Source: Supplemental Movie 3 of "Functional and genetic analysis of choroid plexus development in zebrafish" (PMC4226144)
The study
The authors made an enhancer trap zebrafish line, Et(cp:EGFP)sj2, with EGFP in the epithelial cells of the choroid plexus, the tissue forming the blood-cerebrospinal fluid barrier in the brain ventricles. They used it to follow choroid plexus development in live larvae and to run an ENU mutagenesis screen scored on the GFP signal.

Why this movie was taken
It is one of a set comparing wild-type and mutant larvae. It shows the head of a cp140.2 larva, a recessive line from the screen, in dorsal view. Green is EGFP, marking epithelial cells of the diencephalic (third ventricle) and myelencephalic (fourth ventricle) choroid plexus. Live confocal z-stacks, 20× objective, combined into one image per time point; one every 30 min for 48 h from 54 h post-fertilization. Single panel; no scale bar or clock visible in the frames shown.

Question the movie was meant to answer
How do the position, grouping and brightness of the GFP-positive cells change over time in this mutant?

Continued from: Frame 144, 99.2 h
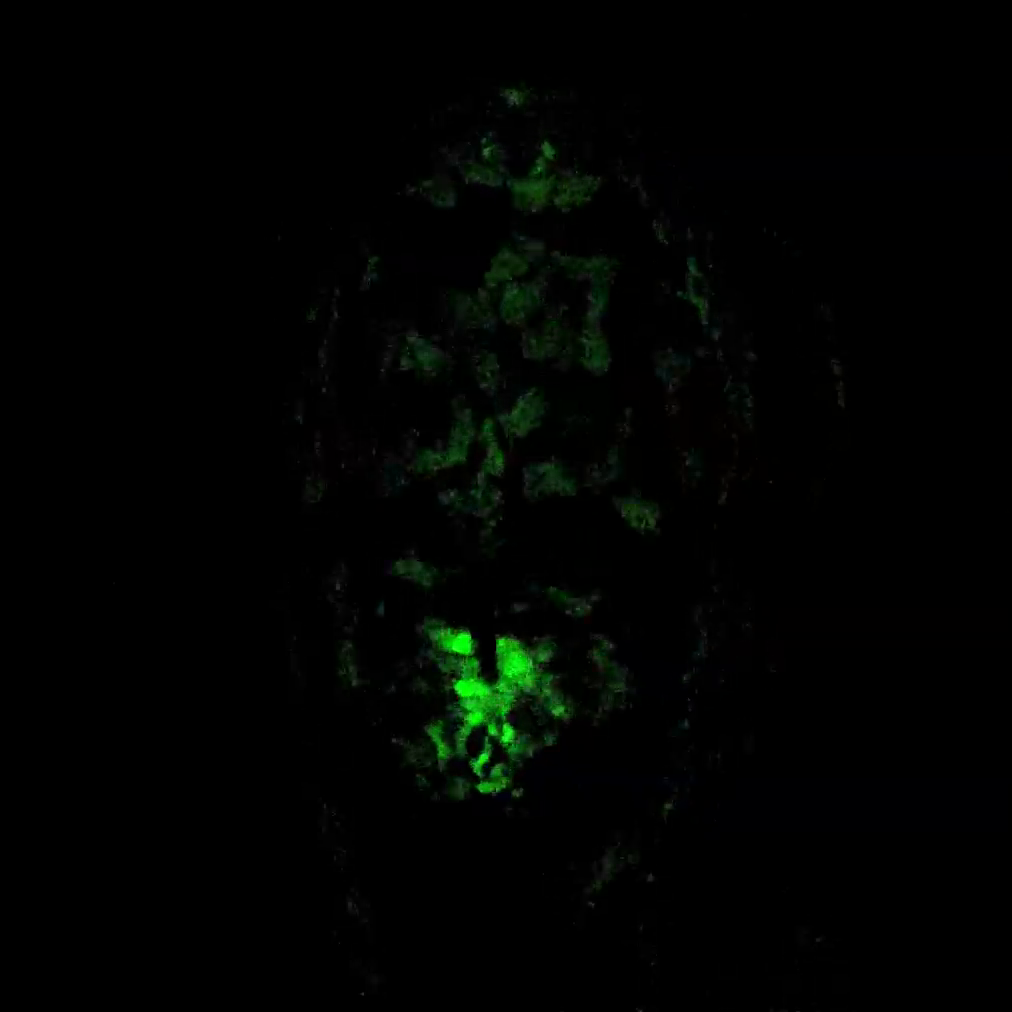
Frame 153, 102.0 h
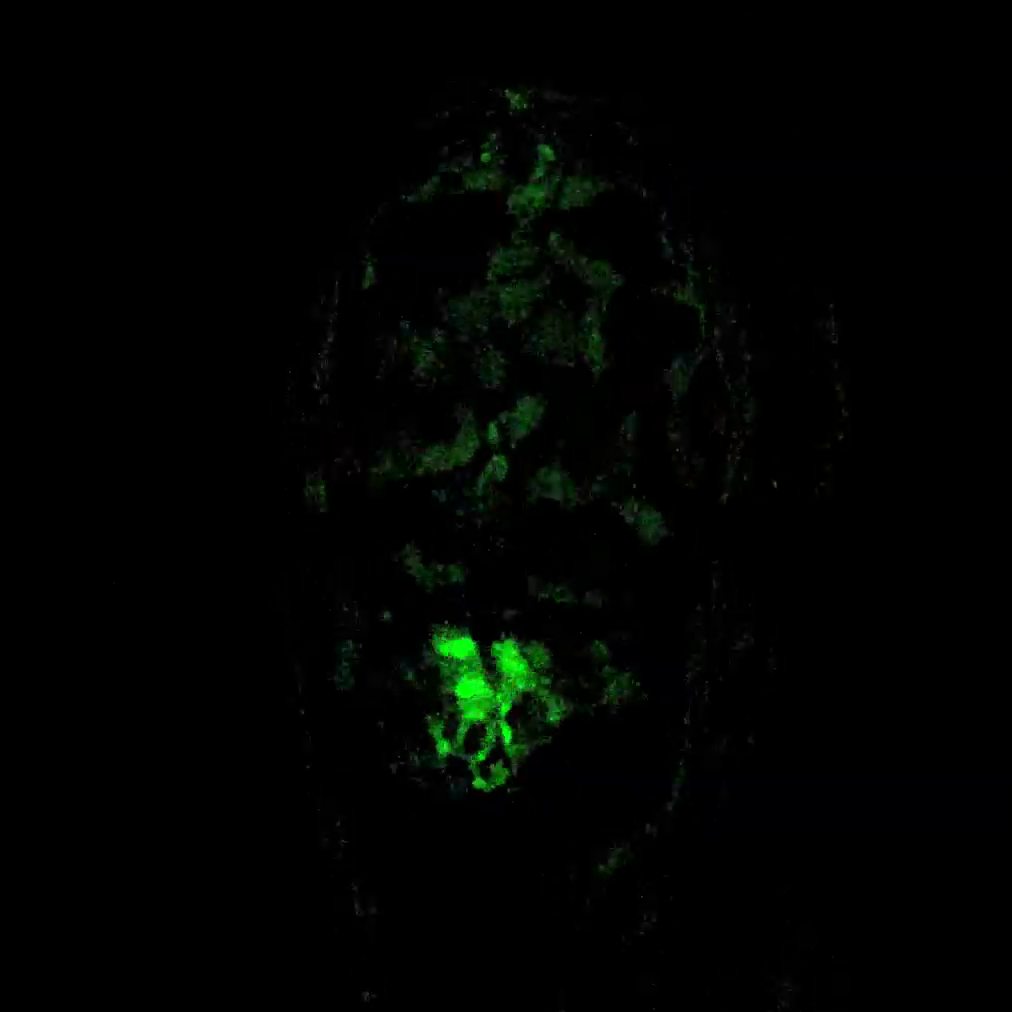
The hindbrain plexus epithelium reorganises into two head-to-tail columns rather than continuing to spread apart. On the denser flank, signal fills in between the front bar and the core, mostly by about 101.1 h, making a broad, bright column whose inner edge moves toward the midline. The opposite lobe narrows and trails into a thin strand running back to the rear cells. The front cleft therefore narrows but reaches farther caudally, nearly dividing the formerly joined core. Cells are probably packing along each side of a midline fold or strip of unlabelled roof. The cleft's change from straight to slanting makes a fixed pigment shadow less likely.

At the rear, thin strands still frame the openings, and the denser-side arc brightens at its caudal end and edges inward. Dim cells around the tail fade, while the tail tip shifts slightly forward, so the loosening has stopped. Ahead of the midbrain, the weak midline patch remains, at most about a third as bright as the hindbrain cells. It may be a poorly labelled diencephalic plexus, but its broad sideways extensions and low signal leave that unsettled.

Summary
The choroid plexus epithelium secretes cerebrospinal fluid and seals it from blood. In the hindbrain, its cells differentiate across a thin ventricle roof and must gather into a compact cluster, normally by about 4 days [PMC2528000]. At 54 h, several dozen EGFP-positive cells lay scattered there, already unequal in brightness. Their field lengthened slightly until about 57 h, then shortened. By 64.7 h, front-margin cells and one flank were converging while signal filled the gaps, and by 76.4 h a bright core was linked to a front bar. Cells were probably packing by neighbour exchange or roof contraction while accumulating reporter, although overlap in depth also raises brightness. From about 80 h, remodelling outweighed gathering: cells rounded, and rear openings changed shape (86.8 h). After 92 h the cluster loosened, a front cleft opened by 99.2 h, and at 102 h two columns lay beside it, with thin strands behind. Meanwhile a weak midline patch strengthened ahead of the midbrain, mainly between 89 and 96 h. Bright hindbrain cells persisted throughout, so at least part of the tissue kept its plexus identity.

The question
The movie answers this for the hindbrain. Positive cells changed from a scattered field (54 h) to a loose cluster (64.7 h), then a brighter, connected one (76.4 and 86.8 h), and finally two columns with a strand-like rear (102 h). Front cells moved caudally about as far as the midbrain ahead of them while the tail held still, so the roof between shortened; flanks edged inward less. Total signal rose about 2.5-fold, most in the core and front cells, and the brightest cells later saturate. The study's wild-type movie starts equally scattered but ends in a fuller cluster without the cleft: labelled cells fill about three quarters of its outline, against just over half here. The forebrain differs most: the wild-type diencephalic cluster is distinct by about 65 h and very bright by 80 h, whereas this larva has only the weak late midline patch. This suggests weak or delayed diencephalic labelling and incomplete hindbrain compaction, but one larva of each, possibly different pigment and display settings, and no genotype label keep it short of a proven cp140.2 defect.

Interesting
First, gathering partly reversed: the front half joined, then split around a cleft, and the head-tail span grew by roughly a sixth between 91.9 and 102 h. The wild-type cluster lengthened much less and showed no cleft. Ventricle growth may stretch the roof, or the epithelium may fold along the midline. I am moderately confident the shape changed, but unsure why. Membrane-labelled cells, ventricle dye and wild-type siblings imaged together would test this.

Second, unlabelled openings persisted at the rear from about 74 h, changing outline and leaving thin strands by 102 h. Smaller, rounder openings also occur at the rear tip in wild type, so openings alone are not a mutant trait. They could be folds, reporter-negative cells, which normal plexus contains [PMC2528000], or overlying pigment. Pigment-free larvae, a junction marker such as ZO-1 and optical sections would separate these; dye leakage would test the barrier.

Third, the late midline patch sits where the diencephalic plexus is expected but reaches only about a third of the hindbrain's brightness. It could be weakly labelled plexus or tissue seen between pigment cells; confidence in its appearance is high, in its identity low. A second plexus marker and in situ hybridisation in genotyped larvae would tell whether the tissue is missing, small, or simply not expressing the reporter.

